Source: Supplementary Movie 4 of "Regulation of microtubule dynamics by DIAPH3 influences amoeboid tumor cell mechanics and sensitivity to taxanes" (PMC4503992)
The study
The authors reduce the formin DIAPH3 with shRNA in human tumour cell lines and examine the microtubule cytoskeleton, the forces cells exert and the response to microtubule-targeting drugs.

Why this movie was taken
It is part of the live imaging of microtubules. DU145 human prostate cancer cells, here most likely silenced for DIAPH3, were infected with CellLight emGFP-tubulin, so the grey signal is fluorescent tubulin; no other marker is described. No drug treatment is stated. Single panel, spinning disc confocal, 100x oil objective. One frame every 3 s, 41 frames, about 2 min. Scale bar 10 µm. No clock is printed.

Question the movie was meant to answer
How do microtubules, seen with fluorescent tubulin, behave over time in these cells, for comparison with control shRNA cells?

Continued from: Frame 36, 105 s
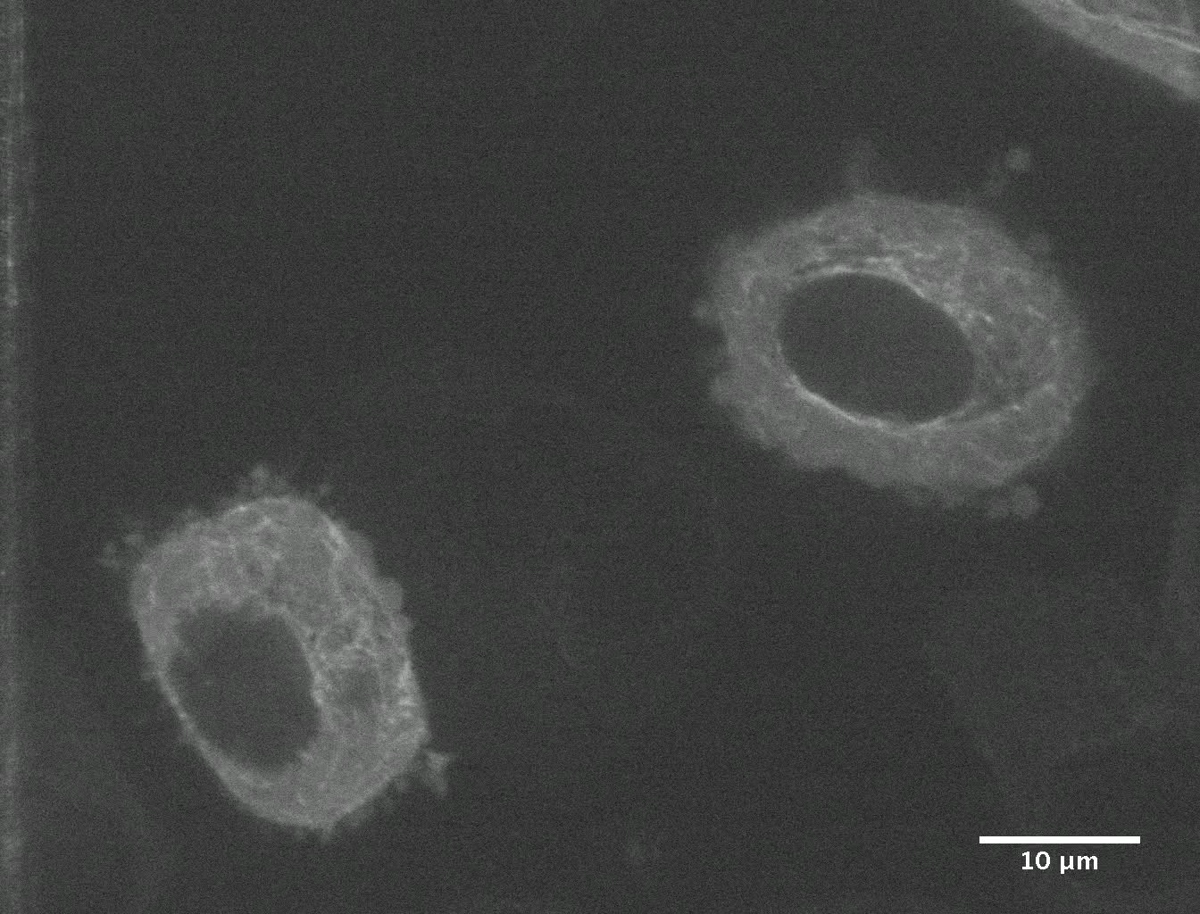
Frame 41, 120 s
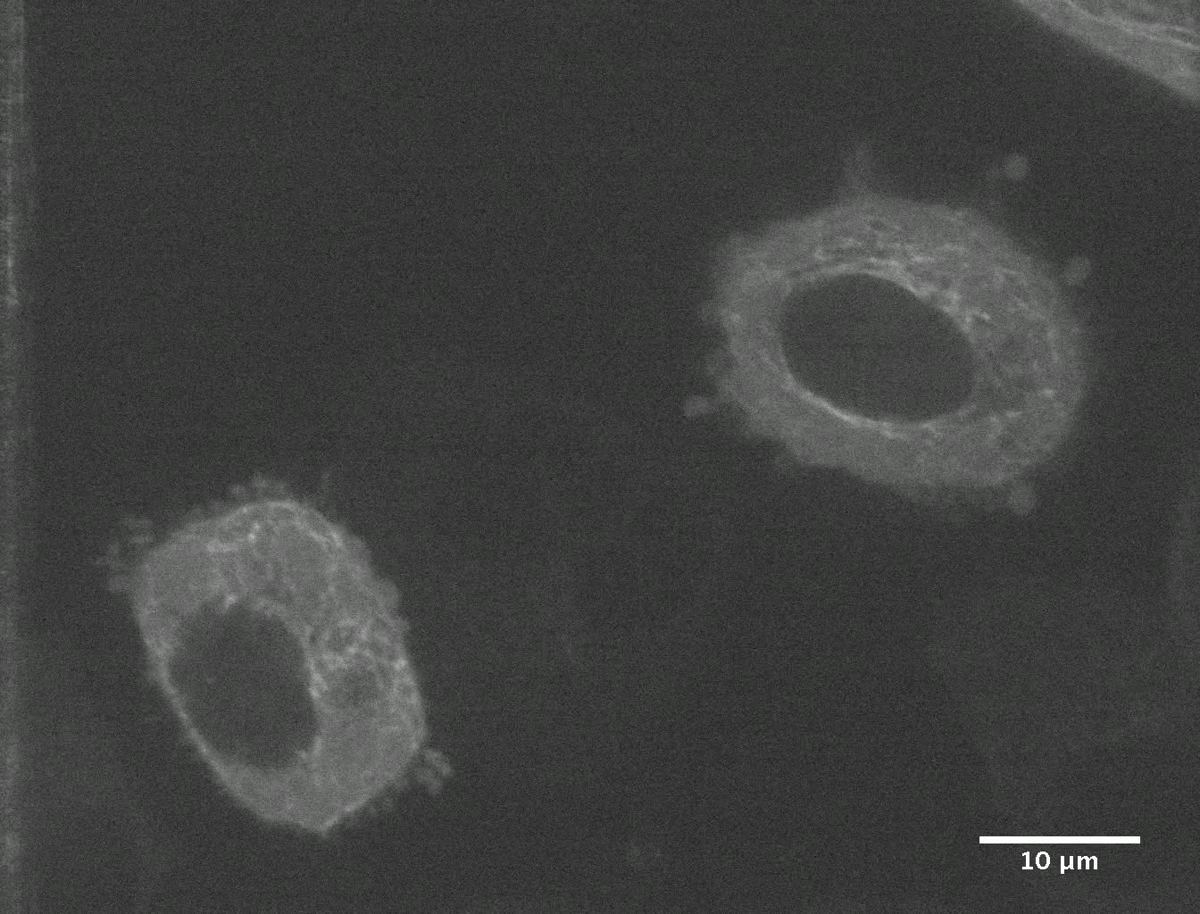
The upper cell's cortex is still yielding at new sites in the last seconds, so blebbing shows no sign of running down over two minutes. Two small buds, each about 1.5 µm across, stand out on opposite flanks by 114 s and persist to the end. The one on the sphere's side is a faint patch at 108 s and a filled bud by 111 s; the other, on the flank facing the lower cell, is absent at 111 s and present at 114 s, so each fills within a few seconds. The remaining lower bleb keeps close to 2 µm across. The bud beyond the knob holds its position, so it is probably tethered or stuck to the substrate. The lower cell's flank bleb is also still there, some 30 s after it filled, so retraction times vary between sites.

In the lower cell, the mesh above the nucleus thins into a few brighter segments under the upper margin by 114 s. Filaments beside the nucleus curve into a loop about 2.5 µm across, perhaps around an organelle. Such rearrangement shows a mobile array, but in one optical section it cannot yield growth or shrinkage rates. The upper perinuclear rim and the haze persist throughout, so no net polymerisation or disassembly is evident. Whether DIAPH3 loss causes any of this depends on the control cells.

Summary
Two interphase DU145 cells combine a mobile microtubule array with a continuously blebbing surface. Their emGFP-tubulin marks curved filaments, densest around the nuclei, and a strong diffuse pool. Blebs fill within about 3 to 6 s and the clearest one takes about 50 s to retract, as expected if actomyosin pressure pushes cytosol through weak cortical sites and a rebuilt cortex pulls the membrane back; actin is unlabelled, so this is inferred. In the upper cell, new blebs form at 12 to 15, 51 to 57, 66 to 72, 90 to 102 and 111 to 114 s, some at the site of a bleb that has just retracted; the lower cell adds some at 39 to 45, 87 and 99 s. They contain diffuse tubulin but no resolved filaments, so microtubule growth probably does not drive them. No shedding is shown.

Inside, filaments bend, shift and fade. In the lower cell, a filament about 7 µm long straightens by 18 s and partly persists to 42 s, and the mesh rearranges repeatedly. The upper perinuclear rim lasts throughout. Overall signal falls by more than half, in the control movies too, most simply through photobleaching, so dimming alone does not show microtubule loss.

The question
Partly answered. The microtubules remain polymerised yet mobile: in the lower cell, segments lengthen, curve and disperse, while the upper cell keeps its rim. The two control movies differ. Their well-labelled cells are elongated and spread, with long continuous microtubules and bright foci of converging filaments. Their filament pattern also changes more slowly: over 15 s its correlation with itself stays at 0.82 to 0.91, against about 0.7 here and 0.6 to 0.7 in the other movie of silenced cells. Their margins carry small knobs but extend less new area per length of edge, about 0.6 to 1.5 µm² per 100 µm in 15 s, against 3 to 6 here and 4 to 7 in the other silenced movie. This movie resembles that one, supporting the assignment as silenced. Faster rearrangement could mean bending, sliding, focal shifts in rounder cells or faster turnover, so it does not show that the microtubules are less stable. Growth, shrinkage and catastrophe rates cannot be read, because ends are not followed reliably in one optical section. With a few cells per condition, the comparison is suggestive only.

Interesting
First, the upper cell contracts: its corner projections withdraw, its body narrows from about 25 to 23 µm and its visible area falls by about a tenth, while its overall roundness is unchanged. An equally bleached control cell's visible area falls by only about 1%, so dimming alone is an unlikely cause. Contraction, lost adhesion, focal drift or light stress remain possible. Confidence is moderate. Adhesion and membrane markers, z-stacks and lower light would test it.

Second, the upper perinuclear rim outlasts neighbouring filaments along the nucleus's two long sides, and for a while it continues into straight filaments reaching the flank. It may be a stabilised or nucleus-anchored population, or long microtubules sweeping past the nucleus. Persistence is clear; stability is uncertain, because turnover could maintain the rim. Photobleaching recovery, acetylated-tubulin staining and cold or nocodazole challenge would distinguish these.

Third, the corner neighbour keeps long parallel microtubules along a smooth edge, as the spread control cells do. Cell shape or adhesion, or uneven silencing, could set array organisation. Confidence is low, as only one edge is visible. Single-cell DIAPH3 staining, micropatterned cells and myosin inhibition would help.

